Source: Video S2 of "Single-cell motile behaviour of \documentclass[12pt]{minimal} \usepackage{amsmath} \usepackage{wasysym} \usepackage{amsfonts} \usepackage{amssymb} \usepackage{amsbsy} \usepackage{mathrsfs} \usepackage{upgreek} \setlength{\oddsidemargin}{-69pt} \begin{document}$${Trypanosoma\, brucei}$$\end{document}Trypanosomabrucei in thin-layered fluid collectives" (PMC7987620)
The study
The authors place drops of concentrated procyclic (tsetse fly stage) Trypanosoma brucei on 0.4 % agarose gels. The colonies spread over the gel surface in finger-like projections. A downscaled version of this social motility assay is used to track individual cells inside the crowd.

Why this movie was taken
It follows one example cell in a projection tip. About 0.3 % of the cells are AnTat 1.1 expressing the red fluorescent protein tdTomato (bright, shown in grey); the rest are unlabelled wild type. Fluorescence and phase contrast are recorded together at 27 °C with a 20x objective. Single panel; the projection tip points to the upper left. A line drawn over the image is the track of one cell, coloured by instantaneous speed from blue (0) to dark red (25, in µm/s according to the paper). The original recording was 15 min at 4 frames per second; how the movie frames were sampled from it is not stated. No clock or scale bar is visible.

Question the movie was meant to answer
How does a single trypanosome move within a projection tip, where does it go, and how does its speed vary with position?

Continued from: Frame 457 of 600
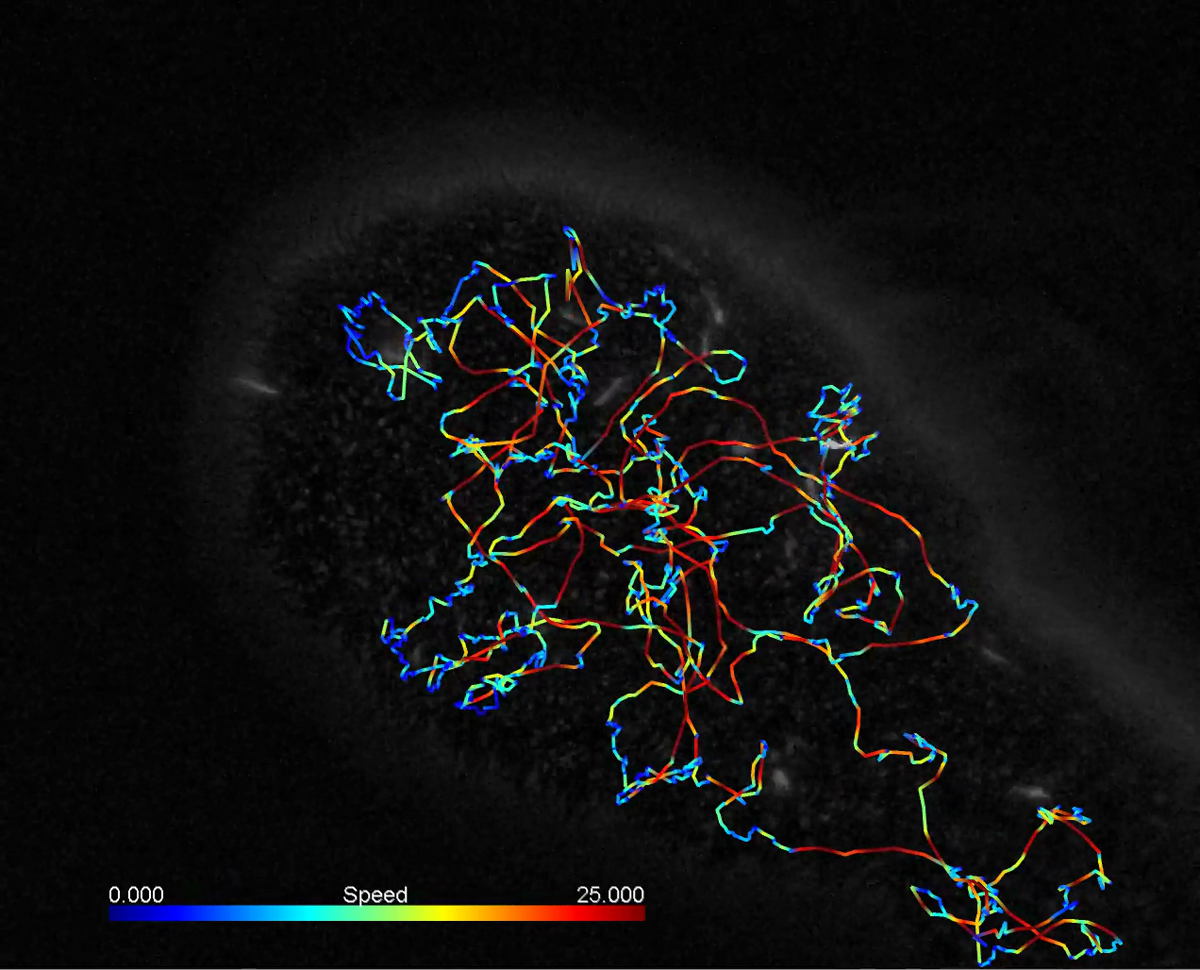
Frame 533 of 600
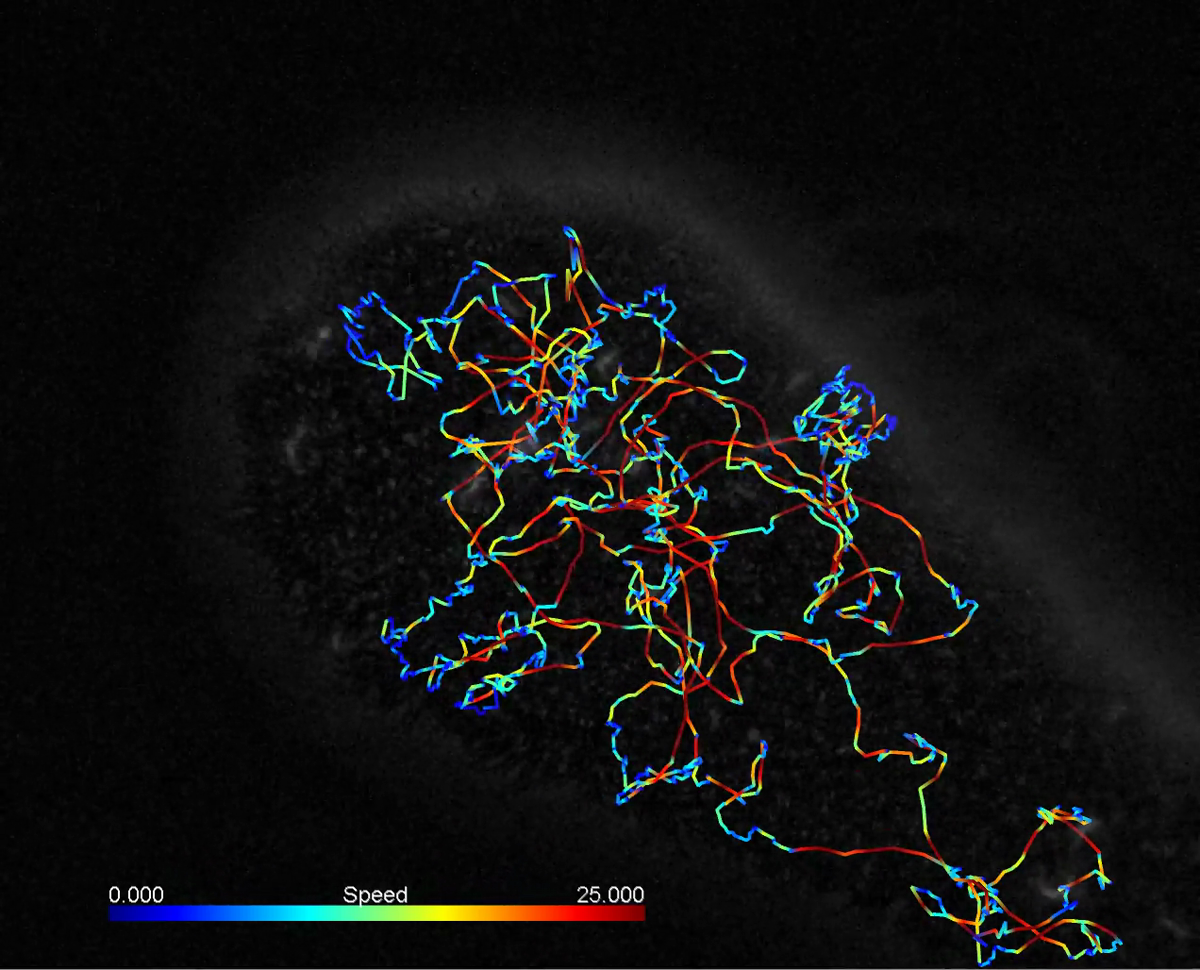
The tracked trypanosome stays longer at the side margin, then escapes and works back toward the front half of the tip. For more than half of this interval it creeps and doubles back at the rim, mostly well below 10 µm/s, thickening the tangle it left earlier. It repeatedly pokes outward with its body lying across the edge, in the posture of the fringe cells, but never crosses it. Surface tension probably confines it there, so its beating is spent on pushing and turning instead of progress. Once it heads inward, it covers a comparable distance in a far shorter time, in fast runs with one sharp bend. Behind the front it slows into another interior knot, makes a loop at higher speed and a brief fast spur, then turns back.

The leading face now stands about one to two body lengths beyond its starting position: the packed interior and other labelled cells lie outside the loop this cell traced at the leading edge at the start. The advance comes from the crowd and its fluid, probably by collective pushing or fluid inflow, while this cell roams behind.

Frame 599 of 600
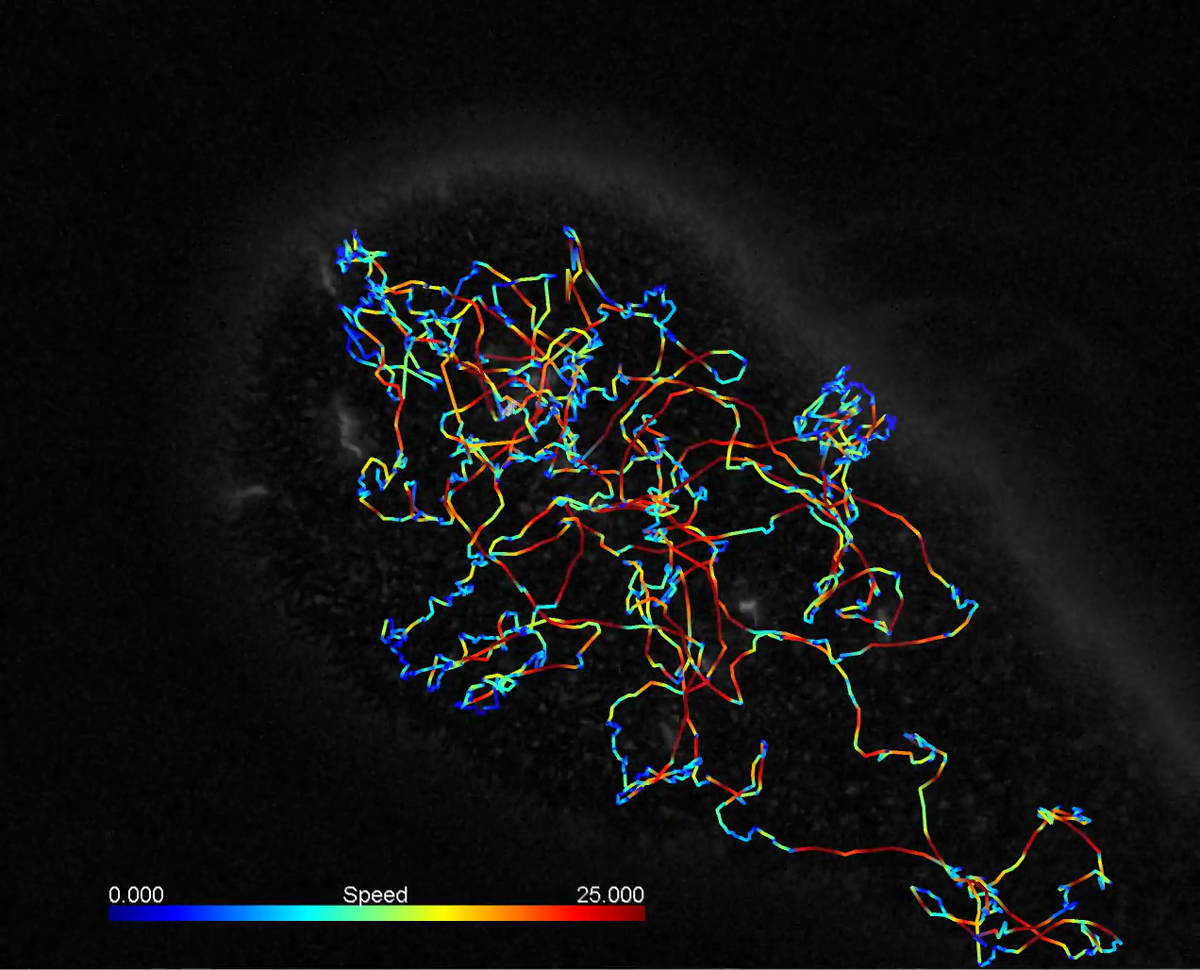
The tracked trypanosome visits the front twice more and ends the movie back in mid-tip, so it never settles at the leading edge. It first returns to the site of its opening loop and lingers only briefly. It then runs fast along the front, loops at moderate speed and turns inward. A second outward run carries it about one body length beyond that opening loop, where it lies across the rim, tangles slowly and again points outward before escaping in fast runs.

This new turning site, with other labelled cells farther out, shows again that the finger has advanced. The old front site is now interior, and the cell passes through it quickly, so its earlier slowing there probably reflected the film edge, which has since moved outward.

Overall, this cell mixes through the tip by persistent runs and reorientations, tending to slow at margins but also in interior knots. At the rim it repeatedly takes the outward posture of the fringe cells and then leaves, so places in the fringe are probably held only for a time. Confinement and collisions probably drive much of its turning, without evident attraction to the front. One track cannot show how typical this is.

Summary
The finger tip is a thin fluid film crowded with procyclic trypanosomes. Each cell swims with its own flagellum, and the film edge probably holds the cells in by surface tension. Interior cells show no common direction, but cells at the rim line up across the edge as a fringe. The tracked tdTomato cell alternated fast runs, often 20 to 25 µm/s, with slow, tangled turns. It began lying across the leading edge and looped there (frames 1 to 41), retreated to the rear of the view (by 153), then returned through mid-tip and visited both margins (153 to 305). It worked forward to one shoulder of the tip (by 381), roamed the flanks and rear half (by 457), and lingered at one side margin before escaping (457 to 533). It visited the front twice more and ended in mid-tip (599). The leading face stood nearly still until about frame 300, then moved out by one to two body lengths. The frames carry no clock; cell size and run length per frame fit even sampling of the 15 min recording, about 1.5 s per step.

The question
Partly answered. This cell moves by persistent runs separated by slow reorientations, and it roams front, flanks, interior and rear without settling anywhere (frames 153, 305 and 457 show this well). In the outermost band it averaged roughly half its interior speed, and its fast runs mostly cross the interior (305, 599). Position alone does not set speed, however: the cell also slows in interior knots. The path is clear, but the speed map rests on one cell, without a resolved flagellar beat. It cannot show how typical this behaviour is, or exclude a weak directional bias.

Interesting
First, the front advanced while this cell was mostly elsewhere: by frames 457 and 599 labelled cells lay beyond its opening loop. One to two body lengths in about 7 min is hundreds of times slower than its runs. Advance may come from collective pushing or fluid inflow rather than from permanent leader cells. The advance is certain, the cause is not. Tracking all labelled cells with the film edge, and adding tracer beads, would test this.

Second, this cell repeatedly took the outward posture of the fringe at the rim (frames 2 to 8, 463 to 480, 572 to 586) and later left, so the fringe probably exchanges cells with the interior. Residence varied: about 17 frames at one side margin (206 to 223) but over 40 at the same site later (457 to 499). Approach angle, local crowding or film depth could set escape time. The posture and variation are clear, the cause a guess. Many edge encounters could be scored for angle and local density, with the flagellar tip labelled to show which end faces out.

Third, the cell slowed in interior places it had earlier crossed fast, so fixed obstacles are unlikely. Collisions or beat reversals could explain this; I am moderately confident they are involved. High-speed imaging of labelled flagella, at several cell densities, would separate them.

